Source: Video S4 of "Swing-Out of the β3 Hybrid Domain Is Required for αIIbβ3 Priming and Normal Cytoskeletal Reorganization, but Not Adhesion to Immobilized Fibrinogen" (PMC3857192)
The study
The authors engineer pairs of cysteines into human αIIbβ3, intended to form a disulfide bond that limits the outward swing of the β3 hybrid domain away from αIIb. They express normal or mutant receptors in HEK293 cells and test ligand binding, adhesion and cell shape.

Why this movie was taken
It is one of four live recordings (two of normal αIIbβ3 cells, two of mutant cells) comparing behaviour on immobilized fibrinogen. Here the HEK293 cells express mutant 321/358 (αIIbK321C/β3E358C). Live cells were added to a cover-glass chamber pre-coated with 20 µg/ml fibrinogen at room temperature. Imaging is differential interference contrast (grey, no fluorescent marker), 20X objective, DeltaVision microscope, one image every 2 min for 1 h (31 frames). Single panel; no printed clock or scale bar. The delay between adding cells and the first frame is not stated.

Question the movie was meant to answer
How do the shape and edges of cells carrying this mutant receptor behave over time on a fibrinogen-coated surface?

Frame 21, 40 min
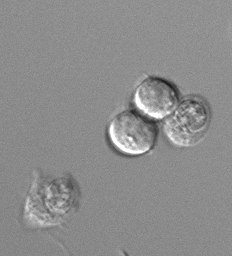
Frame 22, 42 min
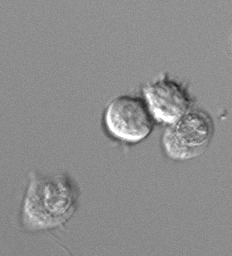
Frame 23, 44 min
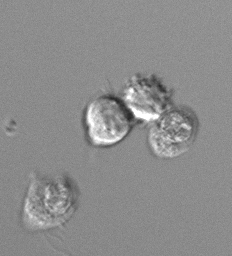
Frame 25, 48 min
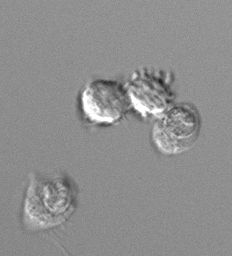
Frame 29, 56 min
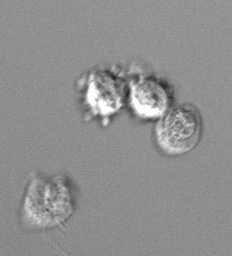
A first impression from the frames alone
Surface roughening starts in one cell and then in its touching partner, skipping the flattened neighbour. Seen: the upper cell is smooth at 40 min and folded at 42 min. Its left partner is still smooth at 42-46 min, begins to roughen at 48 min and is fully ridged at 50 min. The flattened cell, touching the upper cell throughout, stays smooth. Focus is roughly constant, so optics cannot explain one cell changing alone. The 6-8 min lag argues against a simultaneous bath-wide cause such as evaporation raising osmolarity. Inference: a signal may pass between touching cells (released ATP and calcium, or mechanical pull through the contact), with the flattened cell unable to respond because it is leaky or dead. Two independent spontaneous events are equally possible with n=2.

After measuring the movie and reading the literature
Cells roughen in turn; relay by touch unproven
Two touching cells turned from smooth to crinkled 6-8 minutes apart and one became smooth again, but a cell in a sister movie stayed mostly smooth beside a crinkled neighbour, so touch alone is not enough and too few cells were filmed to tell chance from a weak influence.

What cannot be settled comes first: no isolated mutant cell was filmed turning rough, and no calcium, ATP, actin or viability marker was used. Whether the change is private to each cell, and what causes it, is untested.

What is seen is clear. Human kidney cells carrying an αIIbβ3 integrin engineered to prevent hybrid-domain swing-out stay round on fibrinogen. Three form a rotating raft. The upper round cell becomes crinkled between 40 and 42 min (rim contrast 4.5 to 10.0, baseline 5.0±0.7). Its left partner is clearly crinkled at 50 min (13.8, baseline 6.9±1.2) after a small, ambiguous rise from 44 min. The flattened cell never rises. A stationary cell used as a focus monitor hardly changes. The first reader missed that the upper cell is smooth again by 58 min while its partner is still rough.

Does touch pass it on? In mutant movie S3, one smooth cell lies against a persistently rough one from 6 min. It stays smooth for about 26 min, roughens weakly near 32-34 min, clearly at 46-48 min and again at the end, and smooths in between; at 52-56 min it is smooth while touching two rough cells. So a rough neighbour is not sufficient. The S4 upper cell shows that it is not necessary. Yet another S3 cell turned rough just as a rough cell reached it. Counting 2-min steps, onsets with a rough neighbour were 4 of 31 and without one 1 of 34 (p=0.18; 5 of 29, p=0.09, with the weak episode). That leans towards touch, but onsets are late and time is confounded: after 40 min the counts are 4 of 14 and 1 of 4. Reversal was seen in only 2 of 6 mutant cells seen rough.

I put independent episodes at about 60%, a shared slow stress with different thresholds at 20%, and weak contact influence at 15%. Late onsets in both mutant movies are a reason to take the shared stress seriously; the lag does not exclude it.

The paper already reports 'repeated radial extension of the membrane' in these cells, and Fig. S6 shows blebbed, looped edges. Fresh cells blebbing before they attach is known, as is storage of excess surface on rounded cells. A small normal-receptor cell in S2 was also rough at 10 min and smooth by 14 min, so the behaviour is not special to the mutant. What remains new is the timing, the recovery and a counterexample to simple spread by touch.

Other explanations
1) Contact raises the chance of roughening (released ATP, calcium, pull), about 15%. For: S4 order; S3 right-hand cell smooth by eye at 44-50 min (texture 7.0 at 50 min, centres 64 px apart) and rough at 52 min on touching a rough cell (13.1, 49 px); raw counts 4/31 against 1/34. Against: S3 central cell stays smooth most of the time beside a rough one; S4 upper cell smooths beside a rough one; no front; 6-8 min is slow for a calcium wave (established knowledge). The simple form, a rough neighbour always triggers its partner, is excluded by the S3 central cell; a weak or refractory form is not.
2) Shared slow stress (room temperature, drying, light, time since detachment) with different thresholds, about 20%. For: 4 of 5 clear onsets come at 42-52 min and the fifth at 58-60 min, in two separate recordings; all four S3 cells are rough at 60 min. A lag does not exclude this, contrary to the first reader. Against: two cells recover; two S3 cells were already rough on arrival (6 and 48 min).
3) Dying cells, about 4%. Recovery argues against it for two cells; the others are untested.
4) Focus or rotation, about 1%: monitor flat, neighbours in one frame differ.
Flattened cell dead or leaky: low contrast and a conspicuous nucleus fit, but a spread living cell also fits; cannot be told.

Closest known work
Nearest opened paper besides the source: PMC6414319 (passages). Freshly plated cells of four types bleb dynamically before attachment and stop when they attach; 10-30% of non-hESC cells bleb initially; a FAK inhibitor prolongs blebbing in hESC. Same: non-lethal surface activity in unattached fresh cells. Differs: other cells and matrix, individual blebs of about 8 s, no neighbour timing in the passages read.
PMC3857192 (source, opened): same cells, 'repeated radial extension'; no timing between neighbours.
PMC4807848 (opened, passages): rounded CHO and 3T3 cells store excess surface in bleb-like protrusions and cites earlier work on periodically protruding round cells. Differs: mainly models and fixed morphology.
PMC3443220 (opened, passages), PMC3179504 (abstract): substance P-triggered blebbing; an agonist is added.
PMC11947162 (abstract): ferroptosis spreading by membrane contact; lethal.
Left as new: only the 2-min timing in individual touching cells, the recovery, and the S3 counterexample. No print report of non-lethal roughening passed by touch was found, in a title-and-abstract search only.

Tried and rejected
Interior texture separated the S4 cells poorly (upper 13.5 before, 15.0 after onset), so rim contrast was used there. In S3 frames 25-30 the central cell's rim values are inflated by an attached ragged body and an unmasked third cell, so interior texture and eye were used; its 32-34 min episode passes the eye and the rim measure (10.5, 12.6) but not the texture threshold. The last S3 onset is at 58 or 60 min depending on threshold. The S3 right-hand cell is cut by the frame edge; a texture of 13.5 at 48 min conflicts with its smooth look and is probably edge contrast. Out-of-focus S3 frames 6-15 lower rim values of the rough cell. Thresholds and state calls were made unblinded. Sector analysis found no front. Cell shrinkage was not measured. A search for rounded-cell oscillation papers was refused by the search limit. I first rated independent switching 75% and relay 10%; the onset count made me lower and raise these.

